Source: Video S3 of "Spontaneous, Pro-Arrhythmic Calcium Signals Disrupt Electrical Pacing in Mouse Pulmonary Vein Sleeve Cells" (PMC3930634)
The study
The authors cut living lung slices (about 180 µm thick) from adult female BALB/C mice and study calcium signalling in pulmonary vein sleeve cells (PVCs), the myocyte-like cells that ensheath the pulmonary vein. In slices these cells are cut off from the heart's pacemaker. The authors test how the cells' own calcium activity relates to their response to electrical pacing.

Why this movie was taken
It is part of the experiments on external calcium. The slice is loaded with the calcium indicator Oregon Green BAPTA-1 (greyscale, brighter when calcium rises) and imaged by 2-photon microscopy, generally at room temperature. There is a single panel with three parts in sequence: normal medium (1.3 mM Ca2+), after 5 minutes in Ca2+-free medium with 100 µM EGTA, and after 1.3 mM Ca2+ is put back. Printed text gives the bath calcium. Acquisition was 30 images per second; time between parts is cut, and many file frames are repeats. No clock or scale bar is seen in the supplied frames. The caption does not mention electrical stimulation.

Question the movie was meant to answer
Does changing external calcium affect calcium signals in these cells, their spread within or between cells, and the movement of the tissue?

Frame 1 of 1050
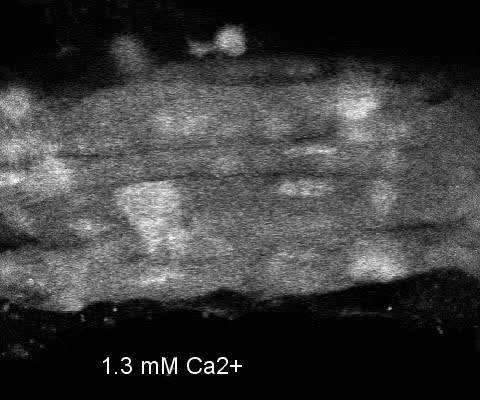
Pulmonary vein sleeve cells are cardiac-type myocytes wrapped around the vein, and here they form a band of closely packed cells, with thin dark lines probably marking cell borders. In heart-like muscle, an action potential opens L-type channels. The small calcium entry triggers ryanodine receptors to release much more from the sarcoplasmic reticulum, the myofilaments shorten, and SERCA and sodium-calcium exchange then clear the calcium. An overfilled store can also release calcium spontaneously, and each release site can ignite its neighbours, sending a wave through the cell. Removing bath calcium with EGTA tests how far signalling and contraction depend on entry, either directly or by keeping the stores full.

In 1.3 mM calcium, the cells are loaded with Oregon Green and differ in brightness, with moderate signal across most of the sleeve and several much brighter patches. The most striking is a wedge whose upper edge stops abruptly at a dark border, as expected if raised calcium were confined to one cell and had not crossed to its neighbour; it may be a wave caught midway. The small ovals along the cell axis could instead be nuclei, which often hold more of this dye. One frame cannot separate a calcium rise from uneven loading, nor show movement; patches that travel or fade would be calcium signals.

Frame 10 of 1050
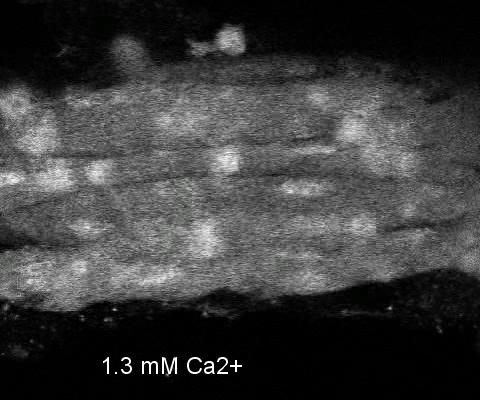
The sleeve cells are releasing calcium in local waves, each cell on its own schedule. The bright wedge has travelled along the cell axis while the cytoplasm behind it dimmed, so it was a calcium rise and not uneven dye. It split on the way: the part against the dark border faded, while the lower part kept advancing as a compact spot. The wedge may therefore have spanned two cells, not one as I suggested, or part of the wave died out.

New foci have meanwhile brightened elsewhere, including two in one strip and another in a central strip, and stay largely between the dark borders. An action potential would raise calcium across whole cells almost together, so these scattered fronts fit spontaneous ryanodine-receptor release passed from site to site, with SERCA probably clearing calcium behind them. The elongated ovals stay put, supporting nuclei. The borders barely shift, so any shortening is too local to move the sleeve visibly.

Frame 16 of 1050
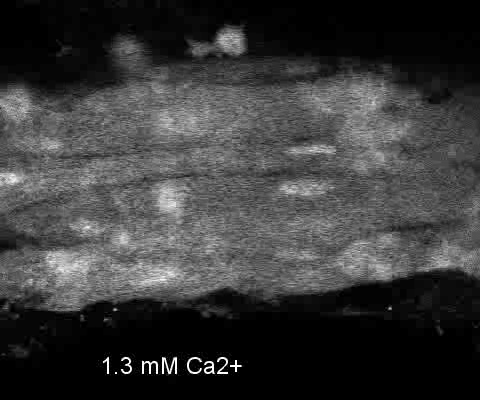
The sleeve cells keep releasing calcium in separate local events, and many of these now die out after a short distance. The remaining compact spot of the original wedge fades in place almost at once. In the central strip, two foci edge toward each other but dim before meeting. Release probably stops when it reaches sites still refractory or stores too depleted to regenerate it, or when the wave leaves the focal plane.

Elsewhere new sites ignite. Near the upper margin a small focus enlarges and blurs into its neighbour, and near the lower margin another appears, brightens quickly, widens and then dims more gradually. That fits rapid ryanodine-receptor release followed by slower diffusion and reuptake. Last, a fresh focus lights up just below a cell border, after the strip above has quietened, so there is no clear sign that it was passed across.

The probable nuclei remain fixed, and the sleeve does not visibly shorten.

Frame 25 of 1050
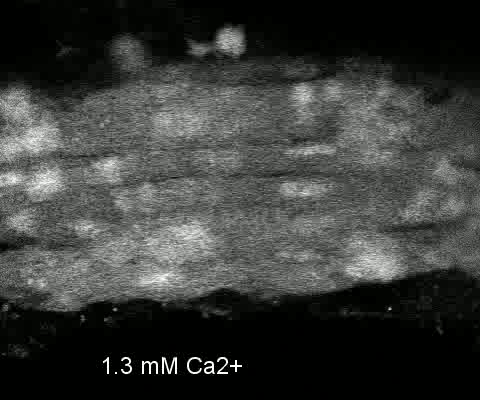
The focus that lit up below the cell border now grows into a true regenerative wave. It widens both ways along the cell while its centre dims, leaving weaker patches, mainly to one side, that soon fade. This fits release igniting fresh ryanodine-receptor sites at its edges while the middle becomes refractory and is cleared. Its upper edge stays sharp against the border, so that junction still shows no clear crossing.

On the opposite side, the signal reaches down toward the next strip, where a bright spot appears. No distinct border is visible there, so the wave may be spreading across one cell's width or passing to a neighbour. This spot meets an expanding focus, and the two merge and dim rather than emerging beyond each other, as expected when each front runs into refractory sites.

Meanwhile the older patch at the lower margin fades, and new foci ignite in several strips at different times. The sleeve remains unsynchronised and does not visibly contract as a whole.

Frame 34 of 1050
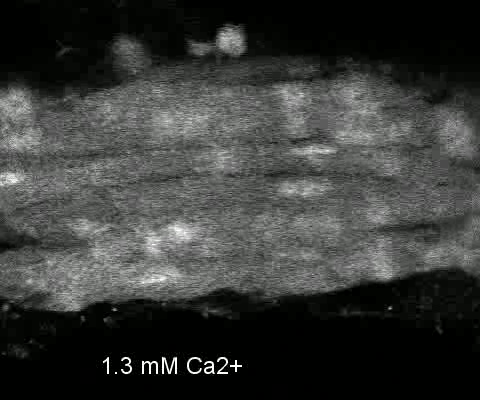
Neighbouring sleeve cells now show three different fates of spontaneous release. Near the upper margin, two bright fronts move apart along the cell axis, one faster, with dimmer cytoplasm between them. This fits a wave spreading both ways from one origin, leaving refractory ryanodine receptors and falling calcium behind it.

In the central strip, a focus quickly brightens between two dark borders, then dims almost in place without setting off a long wave or visibly crossing either border. It probably failed to recruit the next release sites, perhaps because the nearby stores were underfilled.

In the lower strip, the merged patch fades, yet two compact foci soon ignite in almost the same area. If they are the same sites, recovery was faster than my refractory explanation suggests; an overlapping cell or unspent sites could equally be responsible.

Several earlier patches toward the left have largely died away as others start elsewhere. The sleeve still shows no synchronised calcium rise or collective shortening.

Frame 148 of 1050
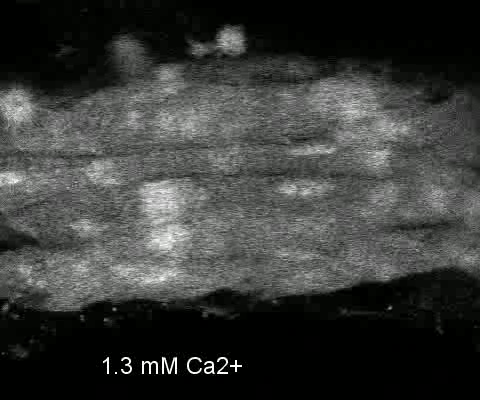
The sleeve cells fire repeatedly from preferred places, each on its own rhythm. In the strip just below the long dark border, much the same stretch of cell lights up, goes quiet and lights up again, at intervals of about 14 to 38 frames. A patch near the lower margin, toward the other end of the sleeve, ticks more steadily, about every 12 frames. This fits local clocks set by SERCA refilling the store and ryanodine receptors recovering, rather than a shared action potential. It also makes repeated release from the same sites more plausible for the lower-strip pair I puzzled over.

A neighbouring patch below the first usually brightens two to four frames after it, in five of six cases since the start and in the same order as the opening wedge; the last time both rise almost together. Independent rhythms would seldom line up so often, so some waves probably pass on. The lower patch also fires alone, and no border between the two is clear enough to show that they are separate cells.

Between the two dark borders, a front advances along the strip, then stalls and dims. The dark cleft looks narrower at moments when the cells beside it light up, but nuclei and borders hold their places, so no shortening shows.

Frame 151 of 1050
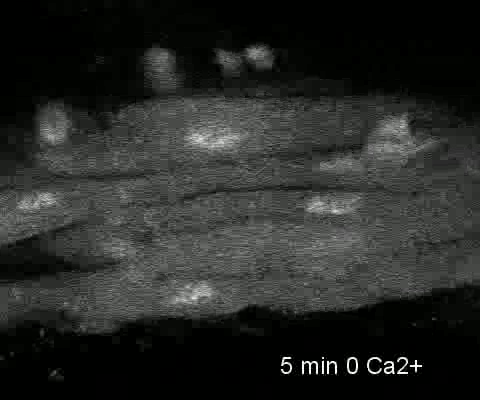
After five minutes without bath calcium, the sleeve cells look largely quiet. The two bright patches below the long dark border are gone, and the cytoplasm is dimmer and more even. With no calcium entering, sodium-calcium exchange probably keeps exporting what the cells release, so SERCA has less to reload and the stores drain below the level needed to ignite a wave.

Most of what stays bright keeps its place relative to the borders: ovals along the cell axis, which strengthens the nuclear reading, and rounded cells at the margin. The broader patch near the upper margin could still be a calcium event. The rounded cells are also dimmer, so bleaching or focus may contribute to the overall fall, and one frame cannot show that waves have stopped.

The sleeve has moved along its axis during the cut, roughly as a block, so more of the cleft at its left end has come into view. The wider gape is therefore weak evidence for relaxation or for loosened calcium-dependent adhesion.

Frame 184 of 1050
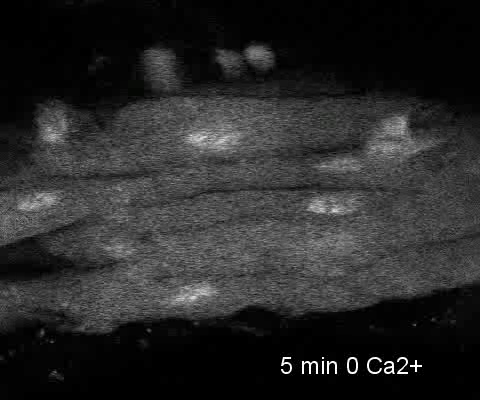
The sleeve cells stay silent without bath calcium: no focus ignites, travels or fades in any strip. A stretch of similar length in normal medium held many waves in different cells, so this silence is unlikely to be a chance pause in one local rhythm, although rare events could still fall outside so short a window.

The broader patch near the upper margin keeps its place and brightness, so it is probably a strongly loaded cell or structure rather than the calcium event I allowed for. The ovals also persist, as nuclei would.

The borders and the cleft hold still, as expected when no calcium reaches the myofilaments, though movement was slight even before. Even spontaneous release from internal stores therefore seems to need external calcium. Store drainage remains my best guess, but loss of a calcium entry that triggers each release would look the same; emptying the stores with caffeine could separate them.

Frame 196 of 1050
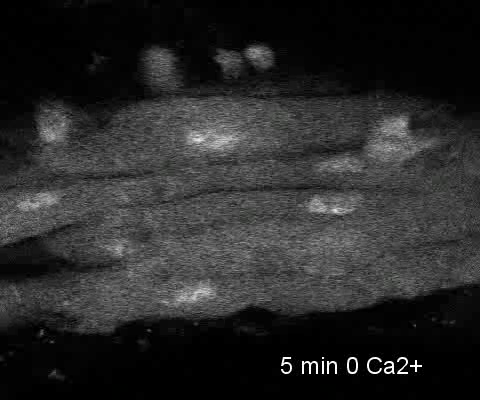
The sleeve cells remain silent without bath calcium: no focus ignites or travels in any strip, and the borders and cleft hold still. The oval nuclei keep their positions, and the small changes in their grain are no larger than the noise between neighbouring frames.

The cytoplasm also shows no clear further fall in Oregon Green signal over this short stretch. Resting calcium therefore seems to have settled at a low level rather than still draining visibly, probably because little leaks from the stores and sodium-calcium exchange removes what does. The indicator reports calcium in the cytoplasm, however, so a steady signal cannot say how much remains in the sarcoplasmic reticulum. The longer silence strengthens the case that these local waves depend on external calcium, but only their return when calcium is restored would rule out damage or dye loss.

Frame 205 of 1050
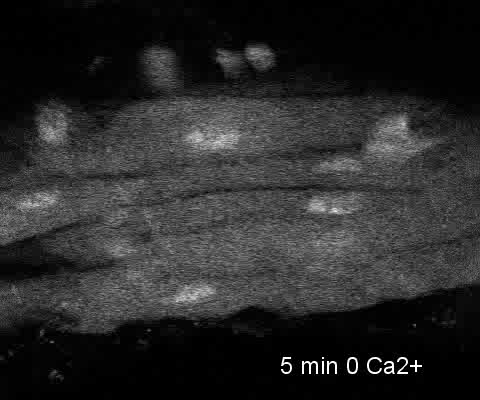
The sleeve cells remain quiet without bath calcium: no focus ignites or spreads, the cytoplasm stays at much the same Oregon Green level, and the borders and cleft hold still. The faint patch near the cleft's tip looks slightly softer, but it neither travels nor changes beyond the flicker between frames, so it is not a release event.

The failure therefore seems to lie at ignition, and not only in spread: in normal medium some foci lit up and died in place, whereas here even those abortive starts are missing. That is what a low store load would probably do, since ryanodine receptors then open less often and each opening releases less. Single-cluster calcium sparks could still be occurring, because events that small and brief might be lost in this noise.

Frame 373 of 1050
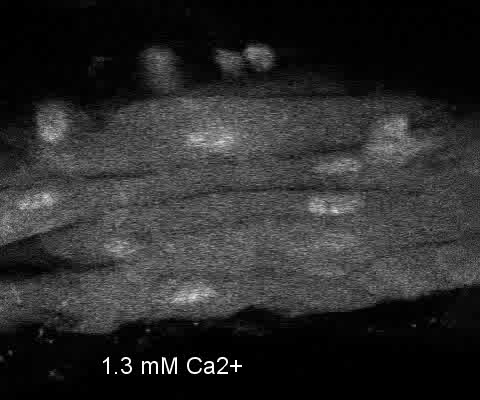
With bath calcium restored, one sleeve cell regains release in steps while the rest stay quiet. For about 36 frames after the calcium label changes, nothing ignites. Then, at the lower margin toward the right end, a small focus near the tissue edge brightens and dies in place several times, at intervals of roughly 12 to 20 frames. Only later does the signal escape, widening to fill a rounded area below a dark border and advancing along the margin; about 40 frames on, a larger wave fills the cell and drops almost to baseline.

Ignition therefore returns before spread, as expected if renewed entry refills the store gradually: one site can fire before its neighbours are loaded enough to answer. The quick falls suggest that SERCA and sodium-calcium exchange still work. The recovery argues against permanent damage or dye loss in this cell, and supports reversible dependence on external calcium. The rounded front shows no crossing into the neighbour.

The marginal cell beneath the cleft does not fire, but its resting signal creeps up, so calcium may be rising there ahead of release. The real time since calcium returned is uncertain because of the cuts. The cleft and nuclei hold still, so one cell's release moves nothing visibly.

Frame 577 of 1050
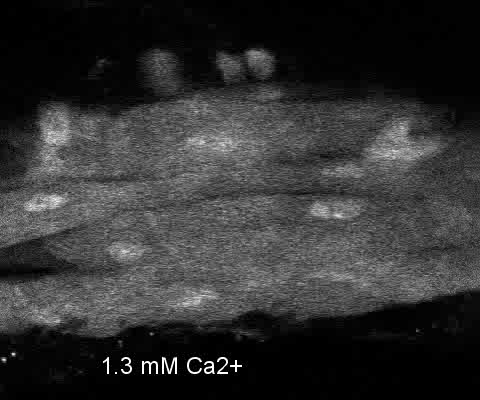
Calcium release spreads through the sleeve one site after another. The first recovered cell at the lower margin speeds up, from full waves about 40 frames apart to about 14. New sites join in turn: near the upper margin, then in the central strip and between the two dark borders, then beside a rounded marginal cell, with strong flares in the marginal cell beneath the cleft from about frame 521. That cell's resting signal climbs by about half before those flares, while rounded cells outside the sleeve hardly brighten. This supports gradual reloading: restored entry gives SERCA calcium to pump, and each cell probably resumes when its store reaches the ryanodine receptors' release threshold.

These are again true waves. One starts beside a rounded marginal cell, advances along its strip and fades, then another follows the same route. In the central strip, a sharp-edged front stays below the long dark border, again without clear crossing.

Several sites toward the cleft fire in a similar order twice, whereas the first recovered cell keeps a shorter rhythm. Similar refill times could explain this partial alignment, though weak coupling remains possible. The sleeve drifts a little with the rounded cells, but two nuclei along its axis also end about 1% closer together, so slight shortening may be starting.

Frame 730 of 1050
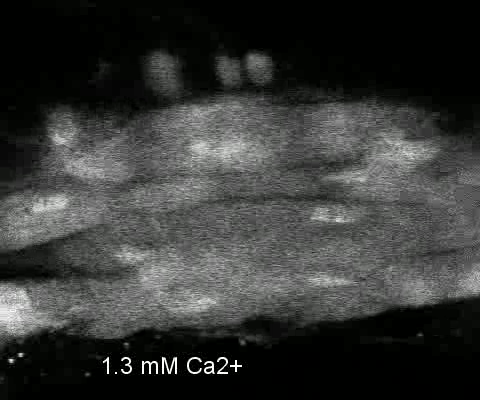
The sleeve cells have moved from patchy recovery to almost tissue-wide wave activity: most strips now contain a calcium rise at most moments, often with another under way elsewhere in the same strip. In the upper strip, two bright stretches are separated by dimmer cytoplasm, as expected if separate release sites had recovered before an earlier wave finished. Calcium entry has probably kept SERCA supplied long enough for stores to refill between releases throughout the sleeve.

The cell at the cleft's tip joins late, near frame 655. Its first wave starts at the rounded end facing the cleft and sweeps inward past the nucleus; by about frame 710 a wave starts near the nucleus and runs outward, so ignition can shift to another part of one cell. It fires about every 25 to 30 frames, whereas the marginal cell below flares about every 14, and their peaks sometimes coincide and sometimes alternate. This favours independent clocks over a shared action potential.

The nuclei now sway as waves pass, and nuclei along the axis end nearly 4% closer together than without calcium. Drift would not bring them together, so the sleeve is probably beginning to hold itself shortened, although its parts do not move in one stroke.

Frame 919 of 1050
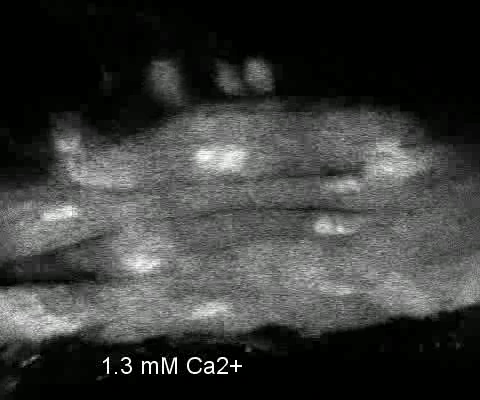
The sleeve cells now sustain frequent calcium release across most of the tissue, and the tissue shortens with it. Nuclei along the axis draw together by about 7% compared with calcium-free medium and sway with growing strokes, which suggests maintained tension with brief pulls on top. The cleft's tip lengthens and retracts, and a small dark gap opens beyond it as that cell's nucleus fades, perhaps because the cell is pulled out of the focal plane. Different nuclei move out of step, so the sleeve still does not contract in one coordinated stroke.

The lower marginal cell flares about every 12 frames, and the cell at the cleft's tip now fires nearly as often. The two keep no fixed order: one may fill while the other is dim, or both may be bright together. The upper strip's flares sometimes match the marginal cell's, but at other moments one is bright without the other, so similar independent rhythms remain likelier than a shared action potential, though weak coupling is possible.

The cleft-tip nucleus brightens with its surrounding cytoplasm, so I was too quick to treat the ovals as steady dye: calcium probably diffuses into the nucleus from each release, although changing focus contributes.

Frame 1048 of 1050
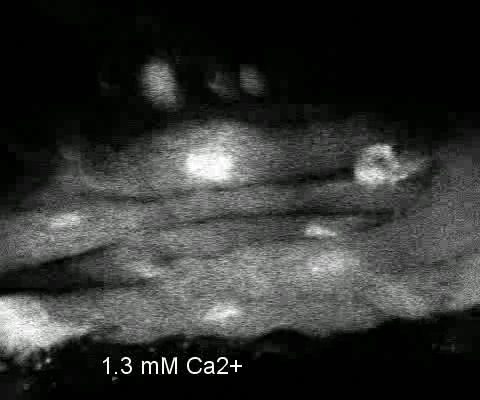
The sleeve cells now turn their calcium releases into clear shortening, and the tissue does not fully relax between them: nuclei along the axis are about 9% closer together than in calcium-free medium, with larger brief strokes on top. Calcium binding troponin C would do this, and releases this frequent may leave too little time for it to let go.

The cell at the cleft's tip shows how neighbours pull on one another. The cleft is usually longest while this cell is dim or just igniting near its nucleus, often when the marginal cell below is bright. As its own wave then runs outward to the rounded end, that end reaches back along the cleft. Pulling by neighbours, or tilt of the tissue through focus, therefore explains the gape better than this cell's own shortening.

Movement reaches far beyond the cleft, as the upper margin sinks, borders widen and nuclei slip in and out of focus. Calcium rises are more aligned across the sleeve than before, partly because the whole tissue rocks through the focal plane, but the marginal and cleft-tip cells tend to alternate, so this is not one coordinated beat. The upper strip's bright core persists between flares, probably a nucleus, with each release forming a halo around it.

Near the upper margin, a bright cell now shows a dark hollow, perhaps through a shifted focal plane or calcium overload. Overall, external calcium reversibly sustains both waves and movement, while clear passage between cells remains unproven.

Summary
Pulmonary vein sleeve cells store calcium in the sarcoplasmic reticulum and release it spontaneously, probably through ryanodine receptors that ignite their neighbours. In 1.3 mM calcium (frames 1-149), cells fire local waves from preferred sites on separate schedules; one patch ticks about every 12 frames. Many waves stall or fade, and the tissue barely moves. After five minutes without bath calcium, no wave or focus appears (frames 151-239), probably because the stores have drained.

Once the label shows calcium again (frame 241), recovery is stepwise. A lower-margin cell first makes small foci that die in place (from about 277), then full waves (from about 325). Other sites join one by one: many by frame 577 and nearly all strips by frame 730, with the cleft-tip cell joining near 655. The marginal cell beneath the cleft brightens at rest from about 350, flares strongly from about 521, and shortens its intervals from about 19 to 10 frames. From about frame 550 the sleeve also shortens: nuclei along its axis end about 9% closer together, with strokes on top but no single coordinated beat. Only frame numbers are given because repeated frames and cuts hide real time.

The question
The movie answers this partly. It clearly shows that external calcium reversibly supports calcium signals: waves in normal medium (1-149), silence without calcium (151-239), and return afterwards (277-1048). Spread within cells is lost and regained too, and during recovery ignition returns before spread. Passage between cells is unresolved: sharp fronts often stop at borders, yet in normal medium one patch followed its neighbour within a few frames in five of six cases, more often than chance would give, without a clear border between them. Movement differs clearly only between the two silent or still periods and late recovery. Because the sleeve hardly moved at the start, its stillness without calcium says little. Late calcium rises become partly aligned, but a sister recording of paced cells shows far tighter whole-tissue rises. One slice, without store measurements, cannot separate store drainage from lost triggering entry.

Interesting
1. Recovery overshoots: late activity is more widespread than at the start, the marginal cell speeds up and brightens, and the sleeve stays shortened. Cells may overload with calcium, as in the heart's "calcium paradox", where returning calcium after 3 to 5 minutes without it causes contracture in rat hearts [PMC3527529]. Reverse sodium-calcium exchange is one candidate, but there an exchanger inhibitor reduced contracture after 3 minutes without calcium and not after 5. The acceleration and shortening are fairly certain; the cause is a guess. Test with exchanger inhibitors, sodium imaging and ratiometric calcium dye.

2. Cells resume at different times, some long after others. They may differ in calcium entry, SERCA activity or release threshold, or the medium may reach them unevenly. In rat pulmonary vein, cells vary widely in their membrane tubules and in how calcium channels couple to ryanodine receptors [PMC5818479]. The stagger is clear, the reason uncertain. Test with store calcium indicators, caffeine pulses and a tracer dye for bath exchange.

3. The cleft-tip nucleus brightens with its cytoplasm, so frequent waves might influence gene expression. I am moderately sure of the brightening, but focus shifts contribute. Test with nucleus-targeted indicators while contraction is blocked.

